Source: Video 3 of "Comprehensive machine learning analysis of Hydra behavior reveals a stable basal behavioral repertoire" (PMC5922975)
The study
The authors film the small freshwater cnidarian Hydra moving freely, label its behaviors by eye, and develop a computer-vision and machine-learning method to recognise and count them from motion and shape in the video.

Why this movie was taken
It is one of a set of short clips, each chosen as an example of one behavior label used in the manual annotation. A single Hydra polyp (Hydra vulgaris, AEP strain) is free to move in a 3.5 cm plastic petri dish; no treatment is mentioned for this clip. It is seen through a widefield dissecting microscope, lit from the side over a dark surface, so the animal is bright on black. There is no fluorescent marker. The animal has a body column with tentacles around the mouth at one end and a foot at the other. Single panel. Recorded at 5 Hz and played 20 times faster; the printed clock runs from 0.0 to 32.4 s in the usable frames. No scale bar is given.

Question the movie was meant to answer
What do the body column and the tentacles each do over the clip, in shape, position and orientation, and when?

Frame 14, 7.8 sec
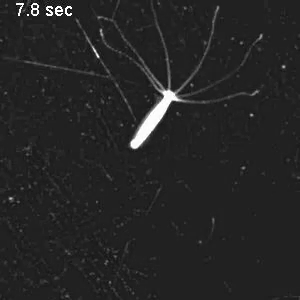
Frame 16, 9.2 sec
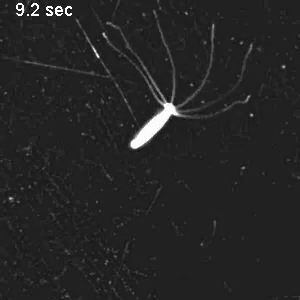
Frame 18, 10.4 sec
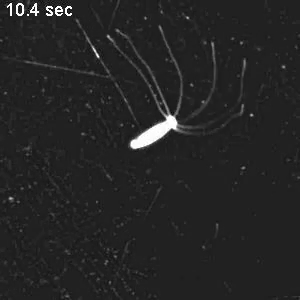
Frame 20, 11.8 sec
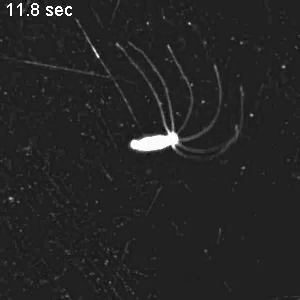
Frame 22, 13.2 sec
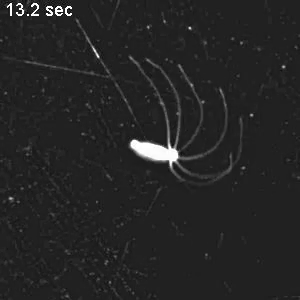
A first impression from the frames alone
During the main swing the head travels almost in a straight line at nearly steady speed instead of on an arc around the foot. Seen in frames: from about 7.8 to 14.4 s the head passes beside the foot on a nearly straight track. By eye, sideways deviation is well under a tenth of the path, and speed varies only modestly. The column is shortest close to where this track is nearest the foot, and angular speed peaks there too. Follows from geometry: a point moving steadily along a straight line shows minimum radius and maximum turning rate at closest approach. Inference: 'shortening, then turning, then re-extension' may therefore be partly one movement, not three muscle programmes. Three explanations are open: the column tips over its foot in three dimensions, so projection gives much of the length change; muscle shortening and bending are coordinated to give a straight head path; or a steady outside pull such as flow carries the head. My notes treated shortening and turning as separate and did not consider this coupling.

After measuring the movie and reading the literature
Swaying Hydra's head takes a nearly straight path
In one swing of one tethered Hydra the body shortened and then partly lengthened again while it turned, so for about seven seconds the head passed its fixed foot on a nearly straight line, but its speed was not steady and more than half of the shortening came before any turning.

A Hydra held by its foot swings its column from one side to the other. The first reader noted that in mid-swing the head does not circle the foot but passes beside it almost in a straight line. The deciding tests, full-rate tracking and a side view, cannot be run on this file, so the cause stays open.

The path is real in this one swing, at 4 of 4 tracking settings. From 7.8 to 11.8 s the head stays within 0.3 px rms of a 44 px line; to 14.4 s it strays about 5% of its chord, where a column of constant length would stray 20%. It is not a perfect line: after 11.8 s the track is a clear arc, and over the whole swing a wide circle fits better. Speed is not steady: it climbs from 9 to 13 px/s and falls back to 8, peaking in the frame of shortest length and fastest turning. Geometry accounts for a little over half of the rise in turning rate.

The idea that shortening, turning and re-extension are one movement fails at the start: over half of the shortening comes between 2.4 and 7.2 s with 1.4 degrees of turning. In the swing itself the two traces fit best with little or no lag, but the optimum is broad.

Before the turn the column gets fatter as it gets shorter, with a volume proxy nearly unchanged, so that shortening is real. During the turn the evidence is mixed. The column still thickens, but tilt could supply up to about half of the visible shortening; afterwards it lengthens with almost no thinning, which real re-extension at constant volume cannot do. Tilt or side lighting must play a part. A current is unlikely: debris lies still before the animal moves and then drifts at about 4 px/s, though few particles could be followed and they keep drifting afterwards.

Among three swings that could be followed, two, apparently of one animal, have near-straight paths (Videos 3 and 9); Video 9 accelerates throughout and shows no lengthening phase. The third, a contraction of another animal in Video 10, is bowed and jerky.

The source paper shows the clip in Fig. 1h and plots neither path nor length in the figures opened. Shortening combined with rotation about a fixed foot, then re-extension in a new direction, is already described for Hydra contractions (PMC10396340). Only the near-straight stretch in a slow, partial sway is left as new, and it is a small detail.

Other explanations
1. 3D tipping over the foot as the main cause of the length change in the swing: about 25%; as a contributor, about 65%. For: length regained without thinning; the authors call dish motion three-dimensional. Against: thickening during shortening; 54% of the shortening at a fixed viewed direction. Not excluded for frames 14-26.

2. A controlled straight head path: about 5%. For: lag near zero. Against: the path is an arc after frame 20, and the lag minimum is broad.

3. Outside flow: about 5%. Against: a drifting thread does not move in frames 2-6, before the animal does, then goes about 4 px/s in frames 14-26 when the head goes 11; a second speck also about 4 px/s. Tentacles trail behind. For: debris keeps drifting (about 1.5 px/s) after the head has nearly stopped, and only two or three particles could be followed, so a weak current is not ruled out.

4. Tracking, drift or splice artefact: about 2%. Against: 4 of 4 settings agree, fixed foot and background.

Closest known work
PMC10396340 (opened in passages; its figures not viewed): nearest. Head and foot were tracked; Hydra contractions are 'frequently accompanied by axial rotation in a spiraling downward motion', peak contractions combine 'simultaneous linear shortening and axial rotation', followed by slow re-extension in a random direction around a fixed foot; its legend describes head trajectories. Same: shortening together with turning, fixed foot, new direction. Differs: full, fast contractions (to 20% of length or less, at least 25% of length per second). Here visible length falls 57% at no more than about 9% of starting length per second. What is left as new is only the near-straight stretch in a slow, partial sway.

PMC11449437 (opened in passages): Hydra anchors its foot and 'sways around with its body column, head and tentacles' before tumbling; head orientation tracked, no sway path in the passages read.

PMC5922975 (source, opened): label and clip only.

PMC3662989 (not opened): octopus arm kinematics, analogy only.

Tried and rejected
Drift, splices and threshold effects: rejected. Outside flow by debris tracking: unlikely, few particles. Pure foreshortening by width and volume proxy: rejected before the turn; not rejected as a large part of frames 14-26. My first proxy cut fixed lengths off both ends, which exaggerates the fall in short columns; a check uses fractions of the length and replaces it. Constant-length arc: rejected. Random V-shaped length traces: rough guide only, since I chose the ranges. Furthest-point tracking in Videos 10 and 4 caught tentacles in places, so no straightness value from it is used; Video 10 was re-tracked and viewed, still with jumps.

